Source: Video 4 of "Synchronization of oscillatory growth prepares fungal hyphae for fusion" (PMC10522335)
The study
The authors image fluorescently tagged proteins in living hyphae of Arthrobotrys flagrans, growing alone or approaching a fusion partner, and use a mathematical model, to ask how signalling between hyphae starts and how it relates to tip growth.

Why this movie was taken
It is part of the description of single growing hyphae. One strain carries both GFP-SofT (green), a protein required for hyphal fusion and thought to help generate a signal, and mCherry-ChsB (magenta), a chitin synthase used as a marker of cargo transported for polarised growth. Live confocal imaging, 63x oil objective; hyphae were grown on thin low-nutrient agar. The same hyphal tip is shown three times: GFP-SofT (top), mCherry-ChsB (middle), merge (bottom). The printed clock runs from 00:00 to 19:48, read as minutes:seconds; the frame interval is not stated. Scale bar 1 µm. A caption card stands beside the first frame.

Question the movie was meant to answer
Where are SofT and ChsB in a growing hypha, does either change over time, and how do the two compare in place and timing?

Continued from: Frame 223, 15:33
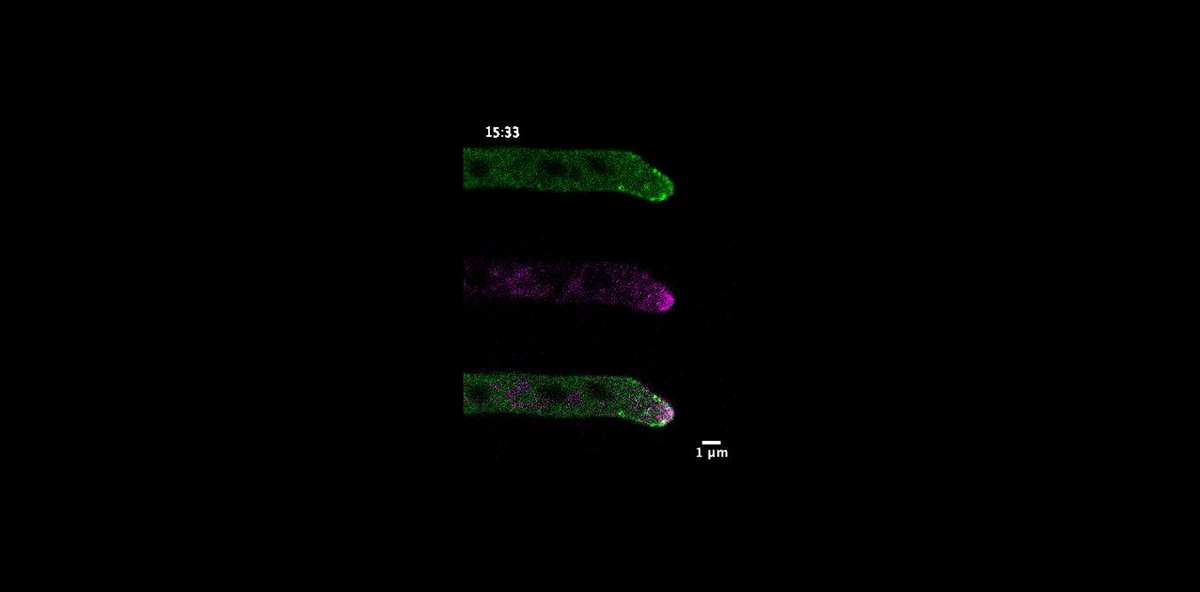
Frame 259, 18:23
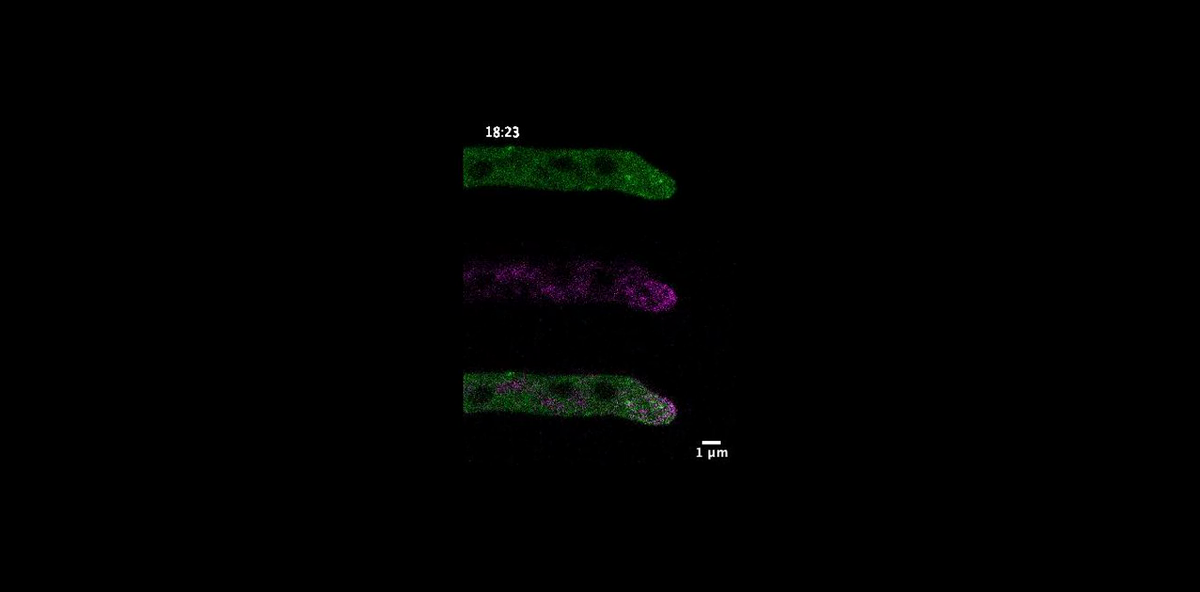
SofT releases from the membrane for a fifth time, and growth cargo disperses with it. The beads fade first from the flanks, persist at the dome at 16:02 and leave only a faint lining by 16:30. SofT then stays cytosolic through 18:23. ChsB is already loosening at 16:02, while SofT still beads the apex, so here cargo disperses slightly ahead of SofT's final loss. Which of the two goes first is evidently not fixed at this sampling.

ChsB partly regathers at a small apical focus at 16:58, spreads again by 17:27 and remains diffuse. SofT does not return within the next 85 s, so a weak, brief focus is probably not enough to trigger recruitment, or a shared oscillator was simply in its wrong phase.

Bright SofT bodies lie inside the tip again, about 2.7 µm behind the apex at 16:02 while SofT still beads the dome, and at a similar distance but nearer the opposite side at 17:27; weaker ones remain at 18:23. Because such spots also appeared shortly before the last pulse, they are not tied to release alone. Transient clustering or internalised membrane both remain possible.

The tip gains only about 0.1 µm, slowing after 16:02 as both proteins disperse.

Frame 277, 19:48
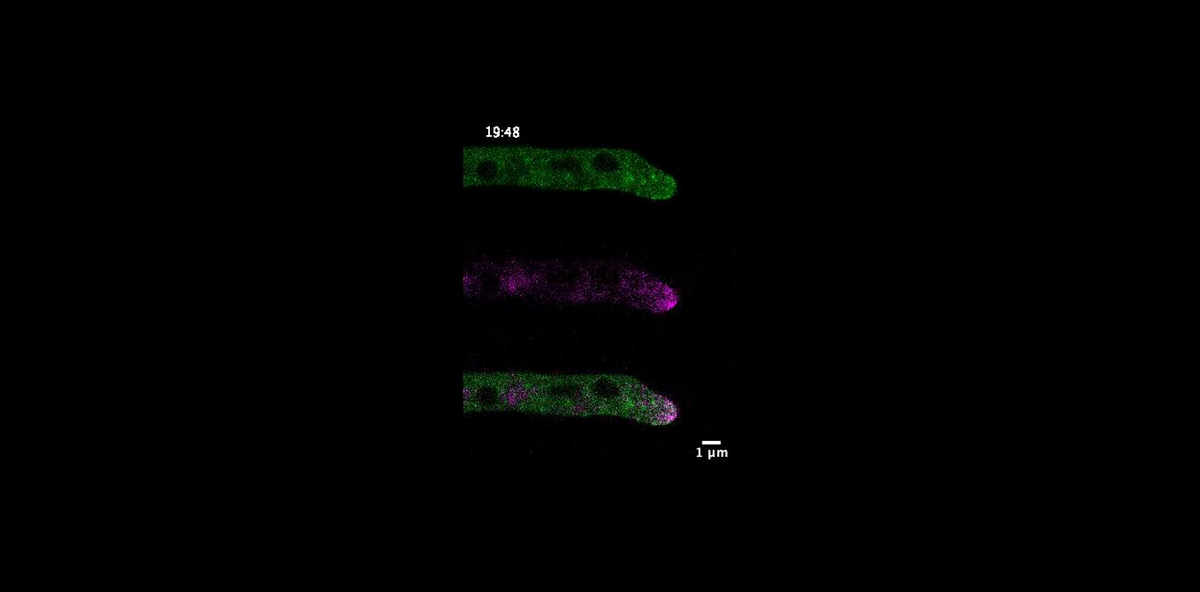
SofT makes a sixth, weaker visit to the membrane, and this time growth cargo focuses late. SofT beads the dome and its favoured flank by 18:52, while ChsB is still spread through the tip. SofT is brightest around the apex at 19:20, as ChsB begins to gather, and is mostly cytosolic by 19:48, just when ChsB reaches its tightest apical focus of this interval. SofT stays near the dome rather than lining both flanks.

A dense ChsB cap in advance is therefore not required for recruitment, which weakens cargo priming. Two loosely coupled oscillators, or a shared one with variable lag, fit better; neither is visible.

This pulse peaks a little under four minutes after the last, so the SofT rhythm persists without a visible partner even as its phase relative to ChsB shifts. Faint SofT spots remain inside the tip throughout, including while SofT is bound.

The tip gains about 0.05–0.1 µm, so it is still extending during this pulse. The advance is too small and too even to decide whether growth steps follow SofT or ChsB when the two part company.

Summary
This hypha recruits SofT to its tip membrane in pulses while keeping wall-building cargo polarised toward the apex. SofT lined the cortex at 00:00, was cytosolic by 00:28, and bound again around 03:46, 07:32, 11:19–11:47, 15:33 and, more weakly, 18:52–19:20. The bound states recur about every 3.5–4 minutes. Most releases took under a minute, and the cytoplasm brightened as the cortex faded, so SofT probably shuttles between cytosol and membrane rather than being destroyed and remade.

ChsB also cycled between a dense apical cap (03:18–03:46, 07:04–07:32, 10:50–11:47, 15:05–15:33) and a diffuse haze (about 05:11–06:07, 09:54, 12:44), but never left the tip region. It gathered before SofT's full return in four cycles and after it in the last, and usually loosened in the same step in which SofT left.

The tip advanced about 0.85 µm in all, roughly 0.04 µm per minute. In the first cycles the advance came as small steps of about 0.15 µm with pauses between; later it was more even. The tip also narrowed and extended from the flank favoured by both proteins at the start. No partner was visible.

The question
The movie answers place and change clearly, and timing partly. SofT alternates between cytosol and membrane: it is bound at 00:00, returning at 03:18, and cytosolic at 04:43, 12:44 and mostly so at 19:48. ChsB stays concentrated toward the apex, but its focus tightens (03:18, 19:48) and loosens (12:44). The two overlap at the dome, while SofT extends further back along the flanks.

Both pulse on nearly the same period, often with ChsB beginning to gather about half a minute before SofT. The last cycle broke that order, so fixed coupling is not shown. The tip stood still after the SofT pulses at 00:00, 03:46 and 07:32 and moved forward while ChsB gathered and SofT returned, which suggests pulsed growth in the same rhythm. The link is not proven: steps are near the measuring limit, fade into steady advance later, and come from one slow hypha sampled every 28 s. Cause cannot be settled here.

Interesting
1. SofT pulses do not need a visible partner. Another solitary hypha in the same study, extending more than ten times faster, also shows regular SofT pulses, about every 2.6 minutes. In *Neurospora* the SO-binding protein EOP-1 oscillates about every 8 minutes in lone germlings, although SO itself has not been seen to (PMC13075794). The period may therefore vary with growth state. Confidence is high for the rhythm, low for what sets it. Test: track outline, SofT and ChsB every few seconds in hyphae growing at different speeds, and perturb calcium, actin or MAP kinase signalling.

2. The tip narrows from a blunt dome (03:18) to an off-axis nose (12:44, 19:48) on the flank where SofT and ChsB were first enriched; one micrometre behind the apex its width falls from about 2.2 to 1.7 µm. The polarity site may have shrunk and shifted, setting a new direction. The shape change is clear; the cause is uncertain, and light stress is possible given the slow growth. Test: image polarity markers such as active Cdc42, vary the light dose, and compare *sofT* mutants.

3. SofT forms bright internal bodies. One persists from 08:29 to 12:44, through a whole membrane pulse, and may start as the cluster under the dome at 08:01. Others appear at 05:39, 13:12–14:37 and 16:02–18:23, so they are not confined to release. They could be internalised membrane or protein clusters that do not exchange with the cycling pool. Confidence is low to moderate, because none could be followed from the cortex with certainty. Test: faster three-dimensional imaging with a membrane dye, photoconvertible SofT, and blocked endocytosis.

